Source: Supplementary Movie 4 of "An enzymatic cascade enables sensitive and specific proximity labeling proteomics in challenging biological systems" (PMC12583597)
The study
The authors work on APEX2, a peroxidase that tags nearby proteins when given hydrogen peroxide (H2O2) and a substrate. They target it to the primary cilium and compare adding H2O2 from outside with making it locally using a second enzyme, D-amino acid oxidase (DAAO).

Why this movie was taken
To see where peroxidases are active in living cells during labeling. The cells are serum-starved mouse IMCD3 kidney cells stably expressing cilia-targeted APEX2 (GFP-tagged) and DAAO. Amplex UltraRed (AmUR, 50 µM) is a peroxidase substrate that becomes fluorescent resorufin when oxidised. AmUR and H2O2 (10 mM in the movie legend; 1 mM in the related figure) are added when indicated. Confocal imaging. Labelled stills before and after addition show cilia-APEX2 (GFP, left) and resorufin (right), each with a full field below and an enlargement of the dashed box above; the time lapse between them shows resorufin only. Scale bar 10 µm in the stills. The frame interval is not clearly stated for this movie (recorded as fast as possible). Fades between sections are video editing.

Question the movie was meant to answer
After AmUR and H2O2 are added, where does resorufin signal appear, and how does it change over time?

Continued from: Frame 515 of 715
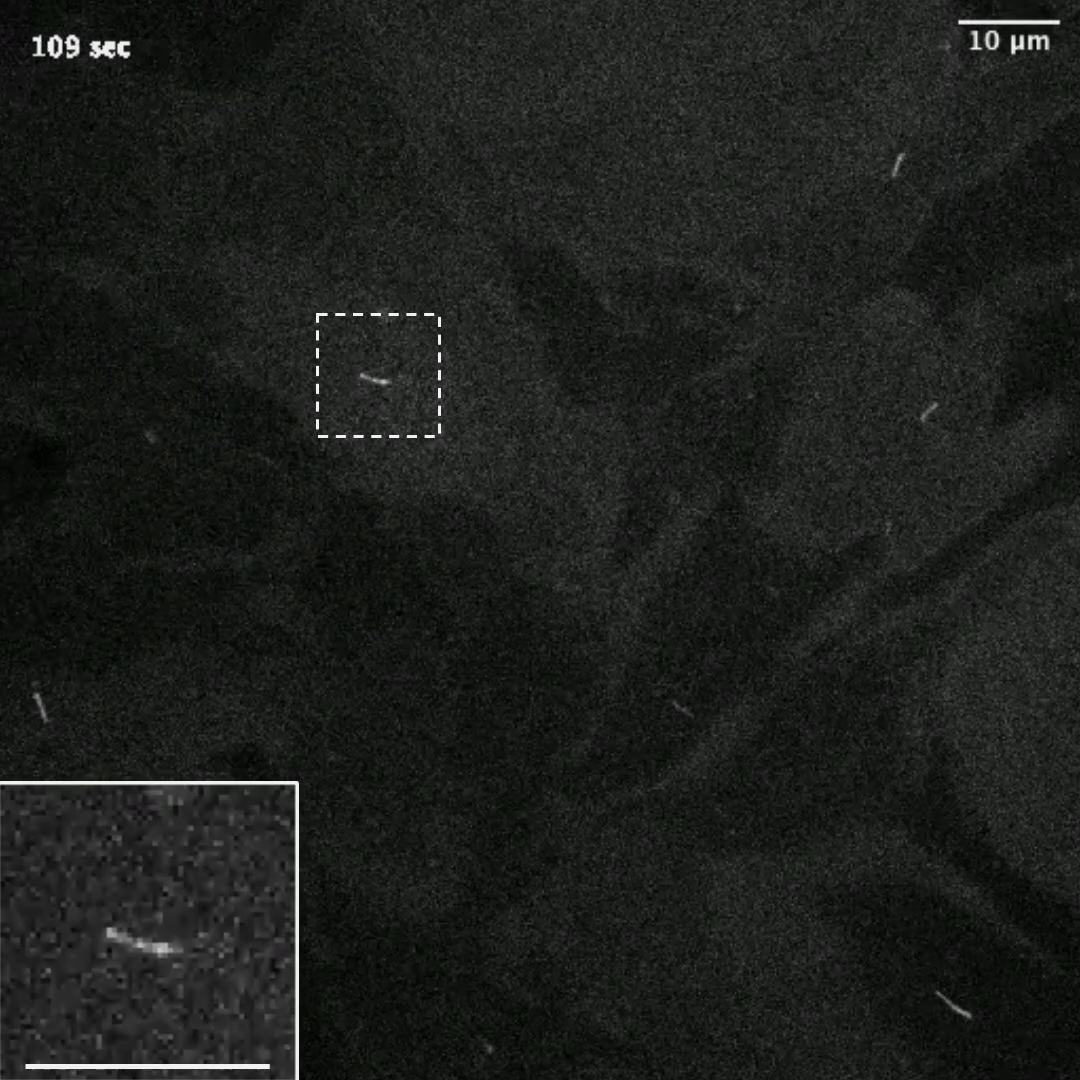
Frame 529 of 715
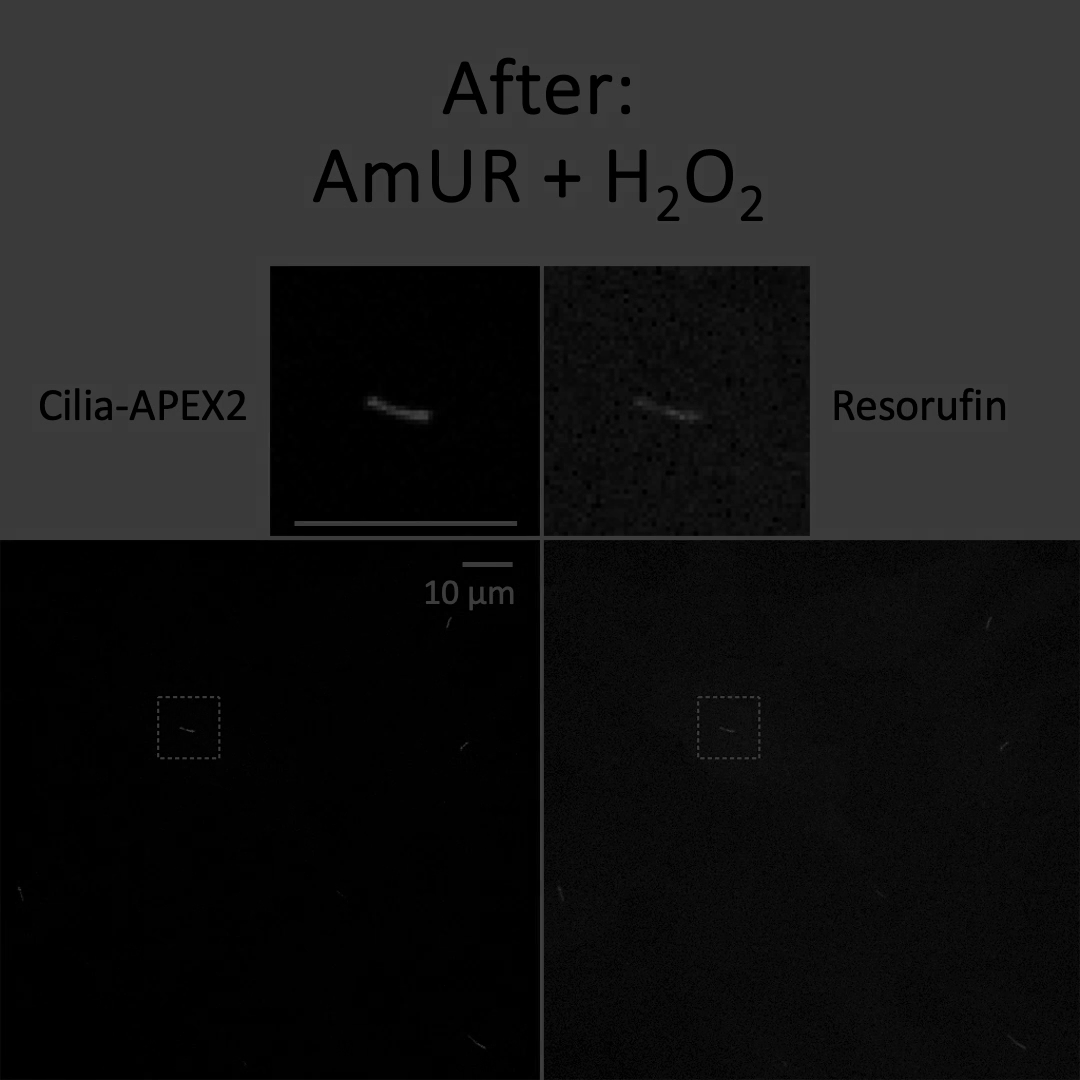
The cilia have kept their APEX2 through the treatment: in this labelled "after" still, GFP marks the same rods, including the curved boxed cilium, with no visible spread into the cell bodies. The oxidant has therefore not visibly dismantled these cilia or emptied them of the enzyme, though retained GFP does not prove that APEX2's heme is still active.

The label confirms that H2O2 as well as AmUR has been added, most simply at the one addition marked in the time lapse. Further oxidation of resorufin and peroxide inactivation of APEX2 are thus plausible causes of the earlier decline, alongside dilution and bleaching.

The resorufin rods follow the GFP rods closely, and the boxed one has the same curve. Bleed-through predicts this match, but so does product held at APEX2, and only the second explains why the rods grew after addition. The still is fading in, so its brightness cannot yet be compared with the pre-addition one.

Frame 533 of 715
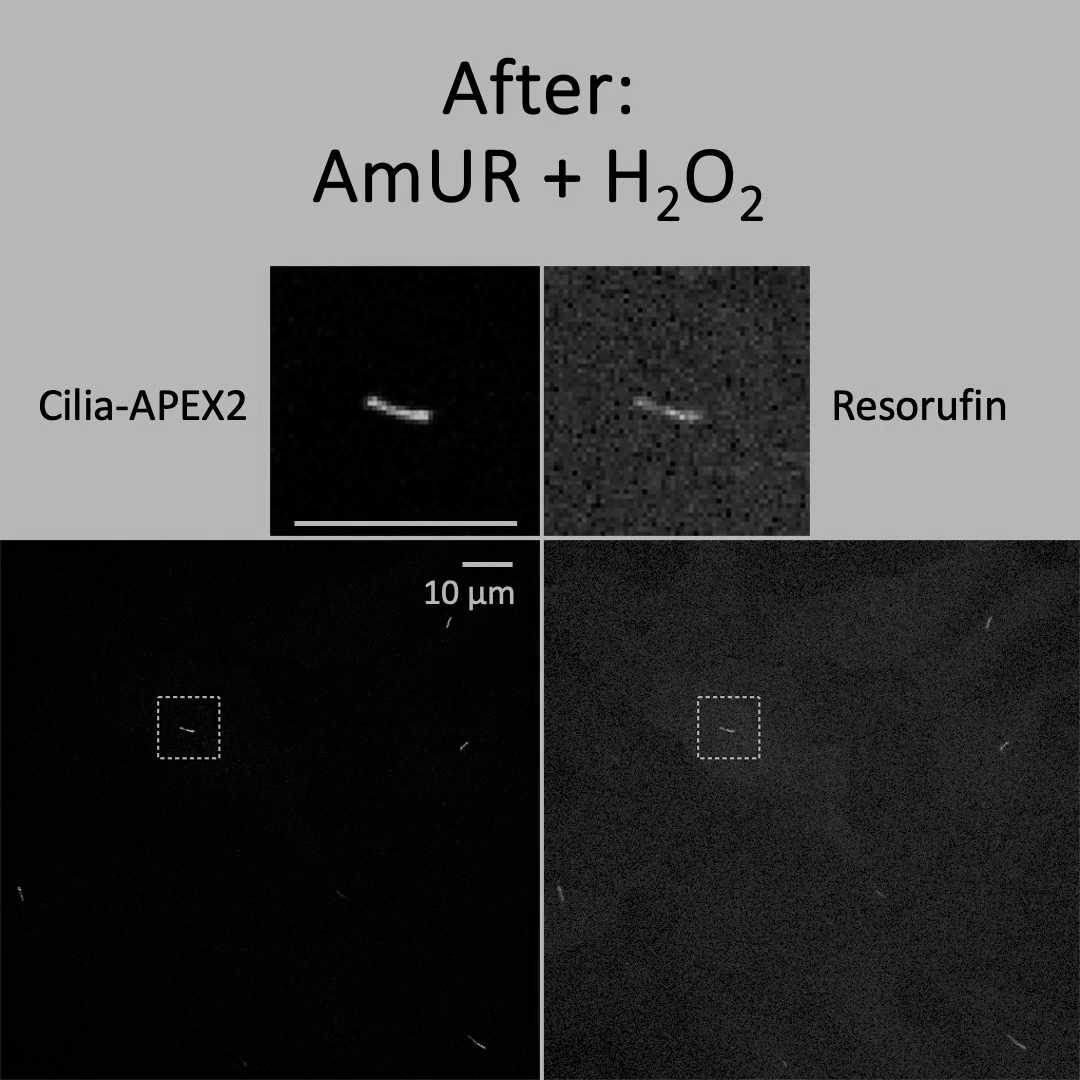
The cells and cilia did nothing new over this interval, because the same after-treatment still is fading in. As it brightens, it shows that some resorufin signal remains after AmUR and H2O2: a weak, diffuse haze covers the field and is strongest over cells, notably the one with the boxed cilium and the large cell below the upper open space. The widest cell-free spaces, which had been brightest in the time lapse, are now weaker than these cells. The GFP channel stays nearly dark away from the cilia, so the haze is not simply GFP bleed-through. It is probably dye product retained in or made by cells, over a residue in the medium, with no steep gradient centred on any cilium.

The cilia-APEX2 rods keep their places and shapes, and in the resorufin channel the boxed rod stands clearly above its grey, noisy surroundings. Resorufin is small and mobile, so product made in a cilium could also have diffused away; the rod shows what is held or being made there, not the total that APEX2 has produced.

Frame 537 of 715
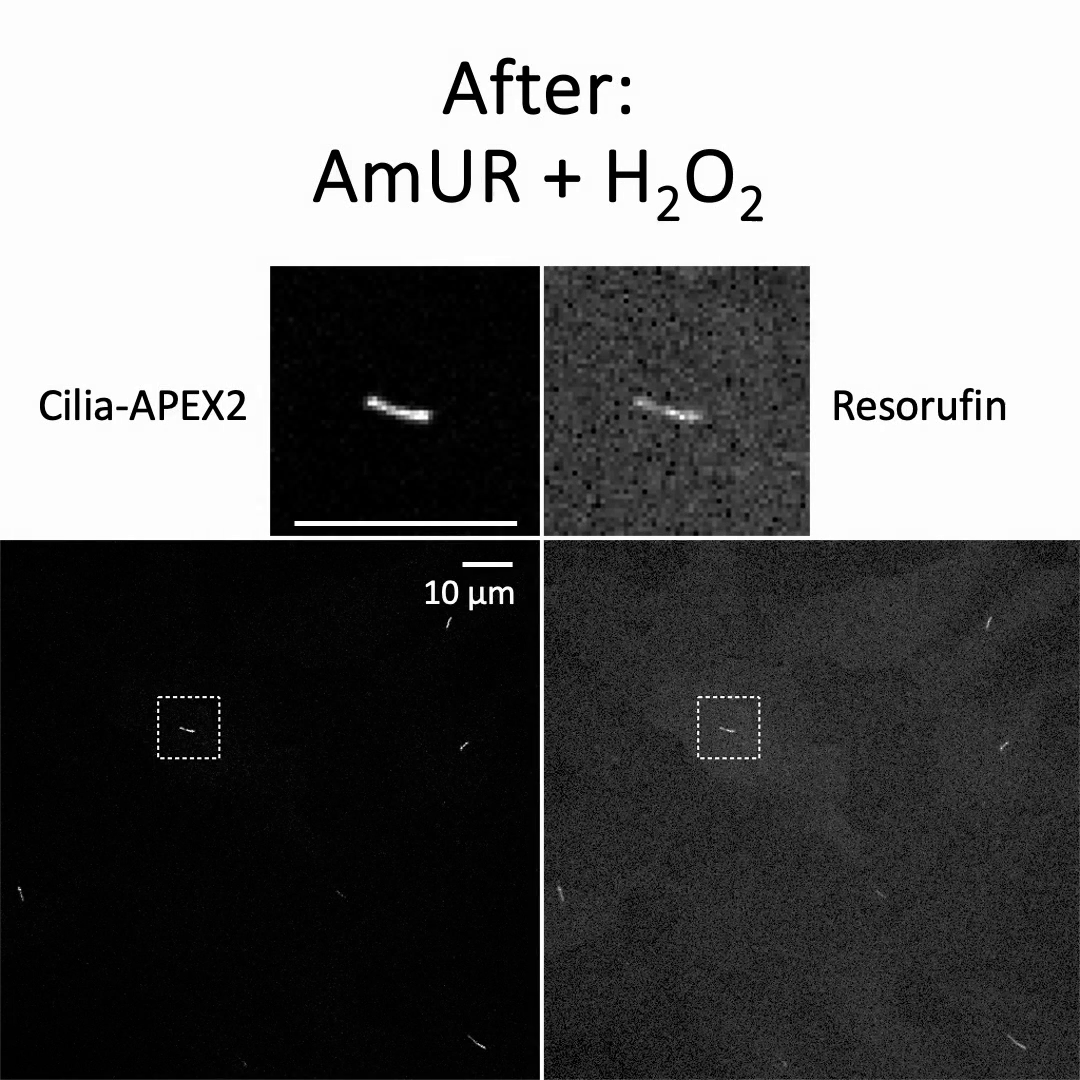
The cells did nothing new here: the after-treatment still has simply reached full brightness, with GFP and resorufin signals rising together with the scale bars. Cilia-APEX2 marks the same rods, and the cell bodies stay nearly dark in the GFP channel.

The still can now be set against the baseline. The cilia have changed in opposite directions in the two channels. Their GFP is weaker, by about a quarter to a half in most and by more than three quarters in the central one, while their resorufin rods are roughly three to six times stronger above background. GFP bleed-through would have fallen with GFP, so it cannot explain the gain; product made or held at APEX2 is the likely source. The GFP loss may be bleaching during imaging, oxidative damage or a small focus change, and it does not by itself mean that APEX2 has left.

The field also keeps a diffuse resorufin haze where it was nearly dark before, so product outside the cilia is real at this display setting. The clear resorufin structures have GFP counterparts; the pinpoint spots that rose in cells during the time lapse are now hardly above noise, and the earlier isolated point is not evident, perhaps because it bleached or moved out of focus.

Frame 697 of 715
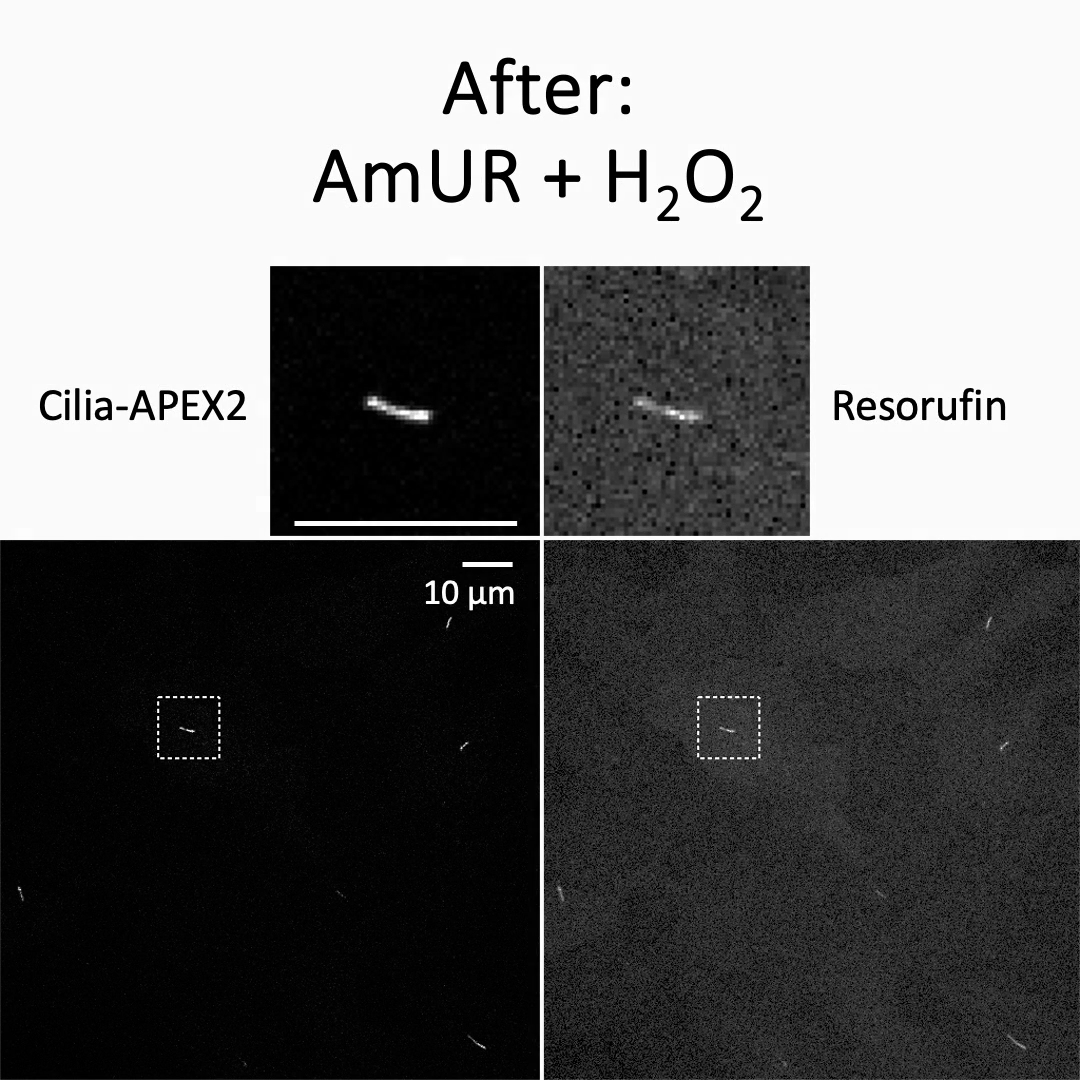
The cells did nothing new over this interval, because the same after-treatment still is held on screen and only begins to fade at the end. The unchanging GFP rods and resorufin haze therefore cannot show that APEX2 is stable or that turnover has stopped.

Taken together, the movie shows resorufin signal rising broadly across the field after addition, peaking at about 40 to 50 sec and falling over the next minute to a faint haze. Cilia-APEX2 stays in its rods, and those rods gain resorufin signal from about 10 sec and keep most of it while the rest of the field dims. Ciliary turnover is therefore likely, alongside a larger signal from elsewhere. Endogenous peroxidases are a strong candidate for the latter, since added H2O2 is known to activate non-ciliary peroxidases in APEX labelling [PMC12633740].

My placing of the brightest regions in medium between cells rests on their shape and on their lack of the faint cellular background seen in the pre-addition GFP channel; no dedicated membrane or cytoplasmic marker is shown. Separating carried-in dye, endogenous oxidation and APEX2 activity would need cells without APEX2 and AmUR without H2O2.

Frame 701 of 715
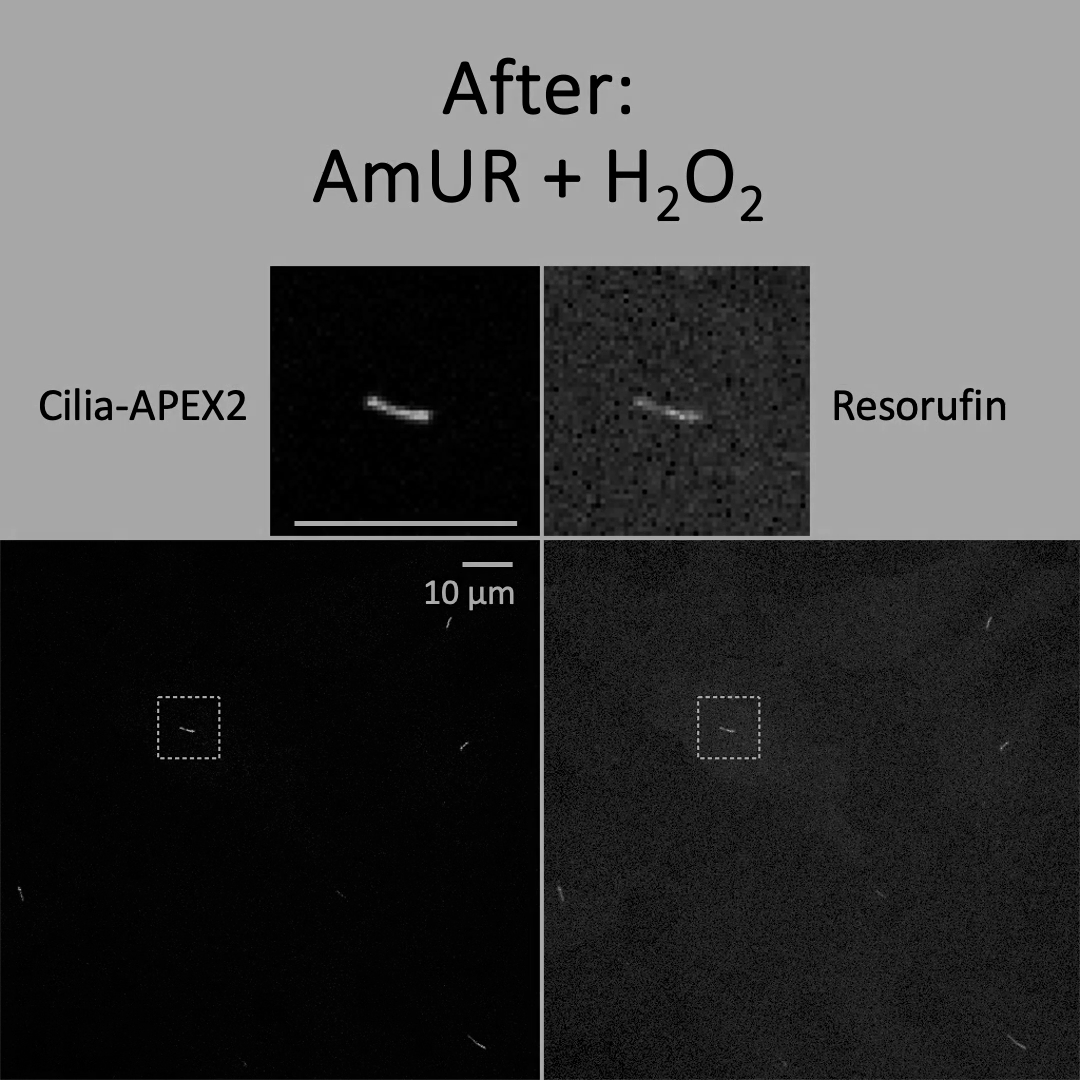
The cells and cilia did nothing new over this interval: the same after-treatment still is fading out, and the cilia-APEX2 rods, the resorufin haze, the scale bars and the background all dim together. The boxed cilium keeps its curve and position in both channels, so its weaker signal does not mean that APEX2 is leaving the cilium, that GFP is bleaching or that resorufin is being cleared.

The haze sinking toward black is likewise not a continuation of the real loss of resorufin seen during the time lapse, when the clock stayed bright while the signal fell. The last usable state of the system is therefore the fully bright still: APEX2 retained in its cilia, a faint diffuse residue of dye product that is strongest over cells, and ciliary resorufin rods several times stronger than before addition, which GFP bleed-through does not explain.

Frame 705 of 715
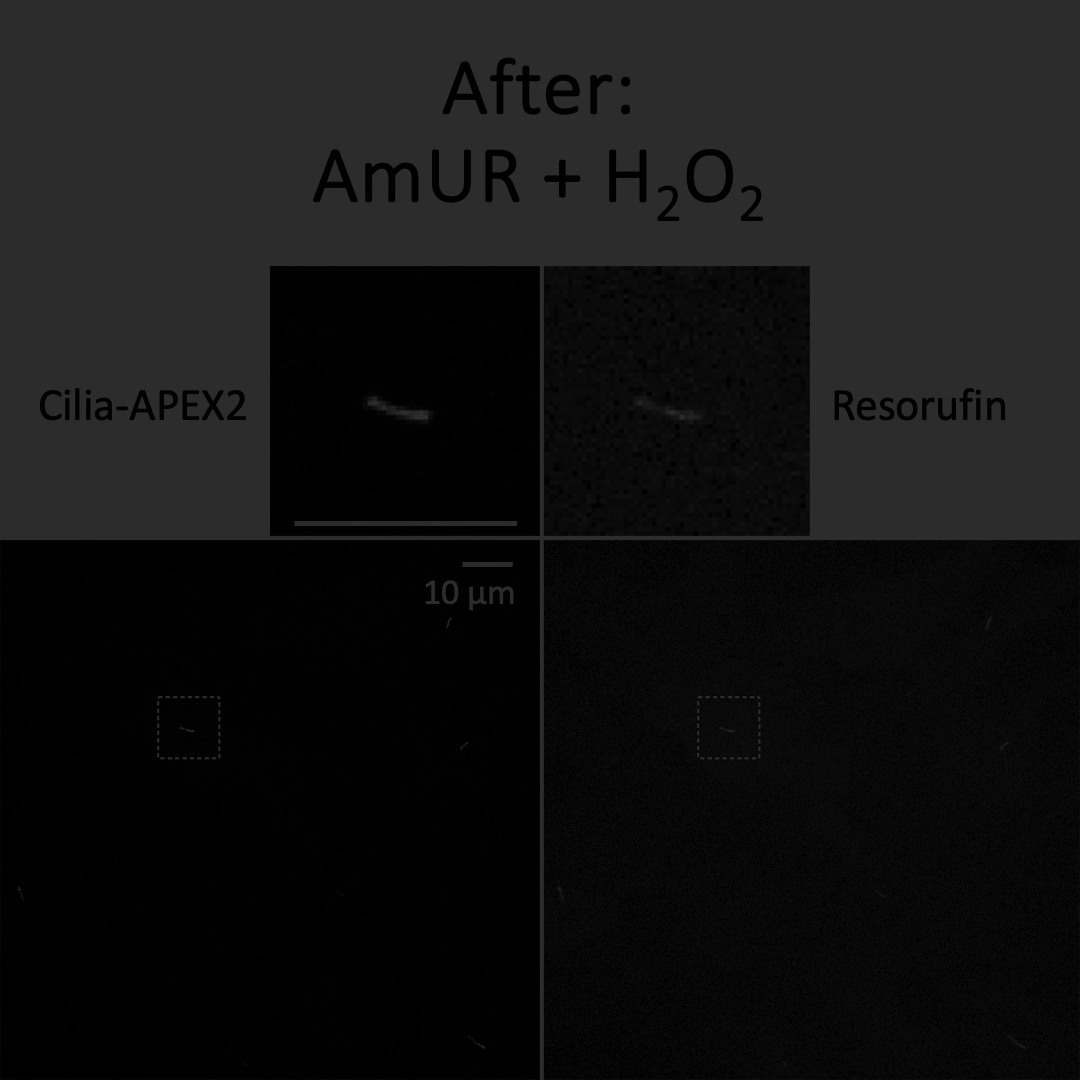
The cells and cilia did nothing new over this interval. The after-treatment still fades almost to black, and the cilia-APEX2 rods and resorufin haze dim together with the scale bars and background. The boxed cilium keeps its curve in both channels, so nothing here suggests loss of APEX2, disassembly of the cilium or further clearance of resorufin. The haze becomes hard to see before the rods do only because it started closer to black, so this does not mean that dye product persists longer in cilia.

The conclusions from the fully bright still therefore stand: APEX2 remains ciliary, while most of the resorufin rise and fall occurred outside the cilia. Because the still carries no time stamp, its residual haze cannot be used to calculate how fast resorufin was lost after the time lapse.

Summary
Serum-starved IMCD3 cells concentrate GFP-tagged APEX2, a heme peroxidase, in their primary cilia. H2O2 activates the heme, which can then oxidise AmUR to mobile, fluorescent resorufin. Before addition, the enzyme marked cilia and the resorufin channel was nearly dark. After substrate addition, marked at 0 sec, cilia and a faint haze both began to brighten by about 10 sec. Broad spaces, probably medium between cells, brightened most and peaked at about 40 sec; small pockets peaked earlier, and most cells later, at about 40 to 56 sec and half the brightness. The field then fell to about a quarter of its peak by 109 sec, faster in the spaces than in the cells. Dilution, bleaching, further oxidation or peroxidase inactivation could explain the loss.

The ciliary rods rose several-fold above their surroundings by 25 to 45 sec and then kept most of that contrast. In the "after" still their GFP is weaker but their resorufin roughly three to six times stronger than before. GFP bleed-through cannot do this, so ciliary APEX2 turnover is likely, though dye binding in cilia is not excluded. The cilia kept their APEX2.

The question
Resorufin signal appears at cilia-APEX2 and, more widely, outside cilia. Both rise from about 10 sec (frame 311); spaces, pockets, cells and rods are all bright by 25 sec (frame 341). Spaces then decline between about 40 and 109 sec (frames 423 to 515), cells more slowly, and rods least. At the end the residual haze is strongest over cells (frame 537). The movie legend describes a burst of peroxidase activity throughout the cell. The cell signal agrees with this, and added H2O2 is known to activate non-ciliary peroxidases [PMC12633740], but the brightest phase lies in spaces that look cell-free. The movie does not show which enzyme made the diffuse signal. In the companion movie with D-Met in place of H2O2, one cilium brightened well before the medium, which stayed dark for about a minute, so the early burst here probably depends on the added H2O2. Controls lacking APEX2, or with AmUR alone, are still needed.

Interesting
Ciliary rods outlast the surrounding signal between 68 and 109 sec. Cilia may retain product, perhaps bound to protein, or keep making it. Confidence that the rods persist is high, and in the cause moderate. Washing out AmUR and H2O2, or bleaching resorufin in one cilium and watching for recovery, would separate these, alongside cilia carrying GFP without APEX2.

Pinpoint spots without GFP counterparts rise over several cells from about 14 sec, peak at about 20 to 45 sec and fade. They may be endogenous peroxidase sites, such as peroxisomes or lysosomes, or vesicles that concentrate dye. Confidence is moderate that they appear and low in their identity. Organelle markers and peroxidase or catalase inhibitors would help.

Neighbouring cells differ in greyness, and the cell with the boxed cilium loses signal more slowly. Cells may differ in dye uptake, export, endogenous peroxidase or H2O2 clearance; carboxylesterases, which convert Amplex Red to resorufin without H2O2 [PMC4708625], could add to this if they also act on AmUR. Confidence in the difference is moderate, in its cause low. A cytoplasmic marker, an H2O2 sensor and peroxidase, esterase or transport inhibitors would help.

